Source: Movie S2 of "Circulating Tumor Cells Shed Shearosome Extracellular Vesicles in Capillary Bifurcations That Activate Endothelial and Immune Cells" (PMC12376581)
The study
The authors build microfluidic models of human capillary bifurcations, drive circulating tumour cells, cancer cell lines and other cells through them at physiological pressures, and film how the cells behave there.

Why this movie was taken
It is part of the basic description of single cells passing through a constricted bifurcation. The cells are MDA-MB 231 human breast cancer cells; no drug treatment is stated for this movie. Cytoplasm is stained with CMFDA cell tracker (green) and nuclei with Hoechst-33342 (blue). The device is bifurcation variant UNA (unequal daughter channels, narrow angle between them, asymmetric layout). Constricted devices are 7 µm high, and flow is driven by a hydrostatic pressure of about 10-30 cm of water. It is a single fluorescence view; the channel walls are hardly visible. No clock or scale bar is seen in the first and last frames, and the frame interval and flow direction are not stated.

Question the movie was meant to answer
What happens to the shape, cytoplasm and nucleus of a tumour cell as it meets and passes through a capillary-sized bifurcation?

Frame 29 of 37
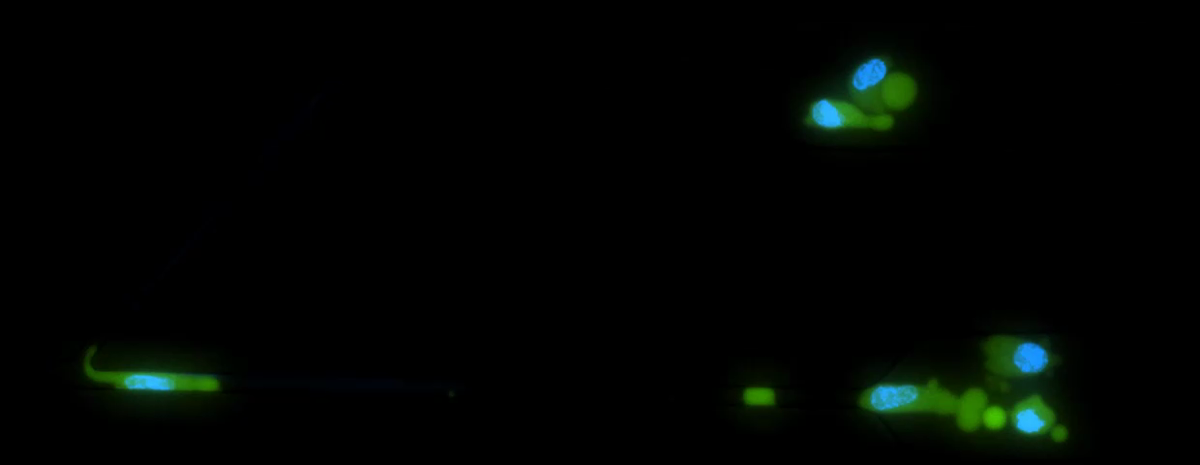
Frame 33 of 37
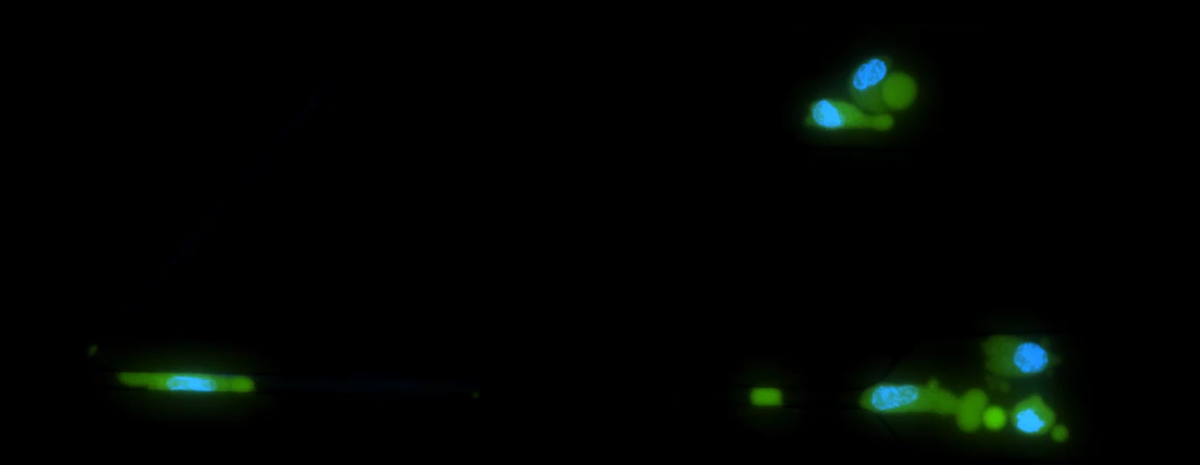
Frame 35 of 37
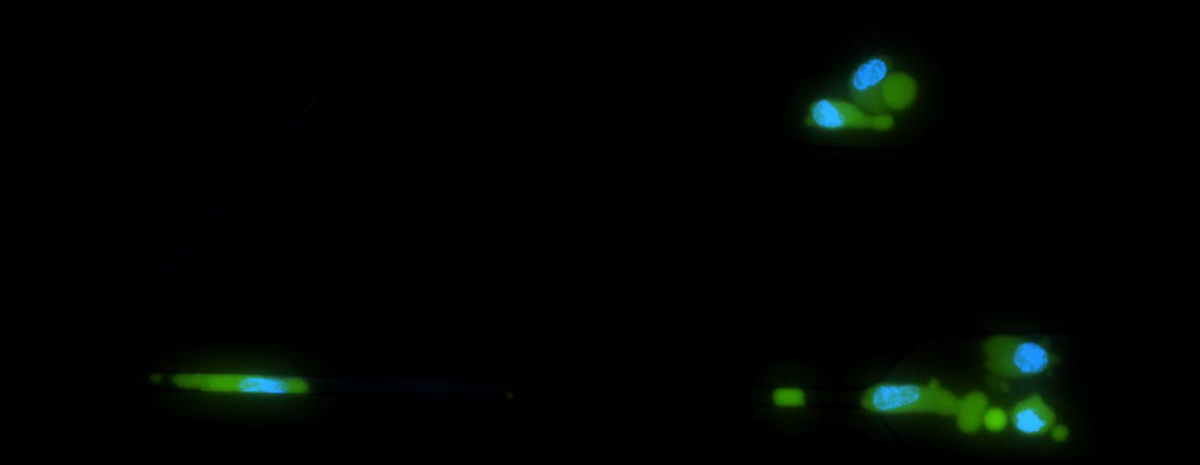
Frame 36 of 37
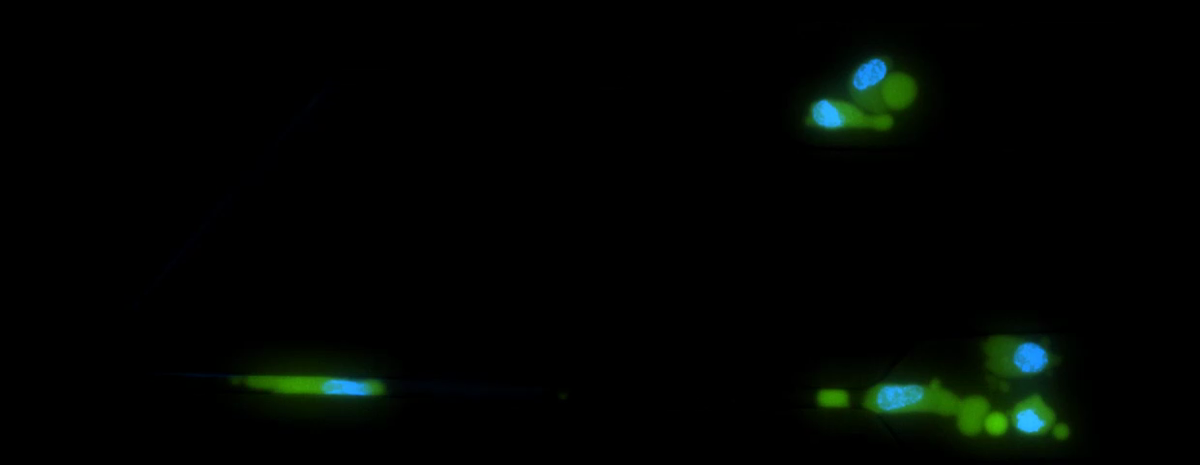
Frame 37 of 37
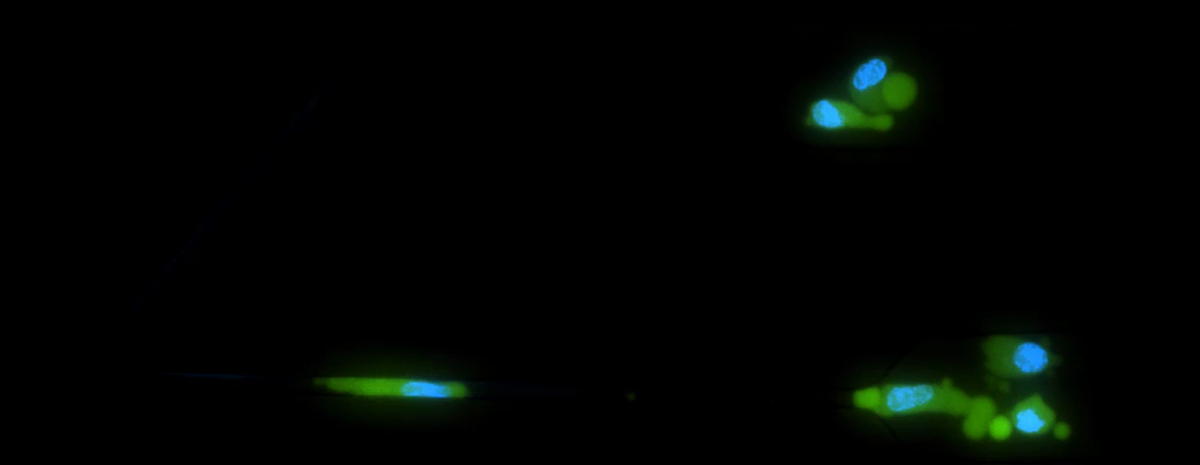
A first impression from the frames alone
The nucleus slides forward through the cytoplasm almost to the leading tip once the cell is free. Seen: the nucleus keeps a steady distance from the tip until about frame 29, then closes on it and pools CMFDA-bright cytoplasm behind. Its length hardly changes. Inference: the nucleus acts as the pressure plug while cytoplasm leaks back around it. A passive plug driving its own cell is a different picture from a nucleus that only resists, as it seemed to at the fork. Active nuclear pushing by actomyosin is another option, though the speed follows the cell's acceleration.

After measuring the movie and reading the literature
Nucleus 'sliding forward' is a two-colour timing artefact
In this one filmed cell the nucleus seems to slide to the front, but the measurements fit the blue nucleus picture being taken almost half a frame after the green cell picture, so that a fast-moving nucleus is drawn too far forward.

A tumour cell straddling a capillary fork withdraws its tail from the side branch and shoots down the straight one. In the overlay its nucleus then seems to glide through the cytoplasm to the tip. The first reader saw this correctly, in one cell: the gap from nuclear front to tip falls from 48 px at frame 31 to 14 px at frame 36 at constant nuclear length. The biological reading fails.

What could not be tested comes first: there is no channel timing in the files or in the Methods passages read, and no usable two-colour particle. Sequential capture is an inference from the images.

If a nucleus ploughed forward, cytoplasm around it should rearrange. It does not. In the red display channel, which carries CMFDA almost alone, a notch stays 20-26 px behind the tip while the blue front passes it. By frames 34 and 35 the CMFDA profile has moved 42 and 74 px and the blue 53 and 100 px, each keeping its shape. That suggests two pictures taken at two moments. One delay of 0.43 frame fits nuclear position in 11 frames to 1.0 px rms, against 10.9 px without it.

Movie S5, a cluster moving in stops and starts, is the independent test. The leading nucleus's offset follows speed with a slope of 0.46-0.49 frame, r about -0.96; 15 of 15 fast frames have a small gap and 7 of 7 near-still frames the full gap. At frame 53, as motion resumes, cytoplasm in 3 of 3 segments has moved about 0.5 px while blue has jumped 5.5 px in all three, and the leading nucleus protrudes beyond its own cell. One frame later the cytoplasm has caught up. Plug, push or recoil does not predict this; static misregistration is ruled out by the return at rest.

Not everything fits perfectly. Estimated delay is smaller at frames 31-32 than later, the slopes of the two movies differ (0.37-0.39 against 0.46-0.49), and a first whole-channel analysis of S5 was noisy. In S2 alone, release and speed are confounded. A few px of real movement are not excluded. S4 and S7 cannot test it.

Fig. 1C labels, matched by me, imply about 1.44 s per frame, hence a delay near 0.6-0.7 s, although the first label does not fit. A published illuminator paper describes this artefact with 525 ms of switching overhead.

The last still of Fig. 1C shows the displaced nucleus without comment. In these two movies, nuclear position relative to cytoplasm can be trusted only when cells are slow. The finding should not be pursued.

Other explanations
Passive nuclear plug with cytoplasm leaking backward (first reader), about 2%. For: the overlay looks like it, and it would follow acceleration. Against: CMFDA shape does not change as the nucleus 'passes'; the gap widens again at frame 37; it cannot explain S5 frame 53. Its proposed tests (beads beside the nucleus, several pressures, lamin A/C or LINC loss) were not done and cannot be done on these files.
Active actomyosin pushing, under 1%. Against: reverses within one frame and is simultaneous in 3 of 3 segments. Blebbistatin data absent.
Elastic recoil on release of the tail, about 1%. For: the tail comes free at about frames 30-34, so in S2 alone release and speed are confounded. Against: recurs in S5 with speed and without such a release.
Static channel misregistration: not the cause, as in S5 the gap returns to 3.6-4.1 px in 7 of 7 near-still frames.
Motion blur: minor; edge widths rise from mostly 8-11 px to 9-13 px.
Threshold or bleed-through: whole-profile correlation agrees with edges for frames 32-35. Blue is saturated (255) in many frames, but its profile length and shape stay constant.

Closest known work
Nearest: PMC4658086 (opened, passages). It says slow mechanical filter switching can make one moving two-colour particle look like two adjacent single-colour ones, and reports about 525 ms overhead per two-channel frame. Same artefact, similar delay; it concerns axonal particles. Left as new: only that it affects nuclei of flowing cells in these two movies, which is a caution, not biology.
PMC3984138 (opened, passages): non-simultaneous channels and moving vesicles; same cause, other object.
PMC13377594 (opened, passages): states that sequential colours give spatiotemporal chromatic artefacts.
PMC10366299 and PMC12055957 (opened, passages): models of suspended nucleated cancer cells in constricted channels; the passages returned showed no nuclear slide to the tip, but I did not read them in full.
PMC11338266, PMC6627020 (not opened; abstract openings only): nuclear forces and recoil in actively migrating cells.
PMC10435470 (opened): not relevant to the delay.

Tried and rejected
Small particle ahead of the cell as a two-colour control: blue too weak (3-5 grey levels) in fast frames. Faint blue band ahead of the cell: broken into compression blocks. Whole-channel cumulative correlation in S5: noisy, drifting between about -5 and +7 px and not a clean match to speed, because new cells enter and red is quantised; replaced by leading-cell edges and fixed segments. Blue profile correlation for S2 frames 36-37 failed. S4 and S7: no usable moving nucleus. Literature searches gave no direct precedent for flow-driven nuclear sliding among the titles and openings returned.

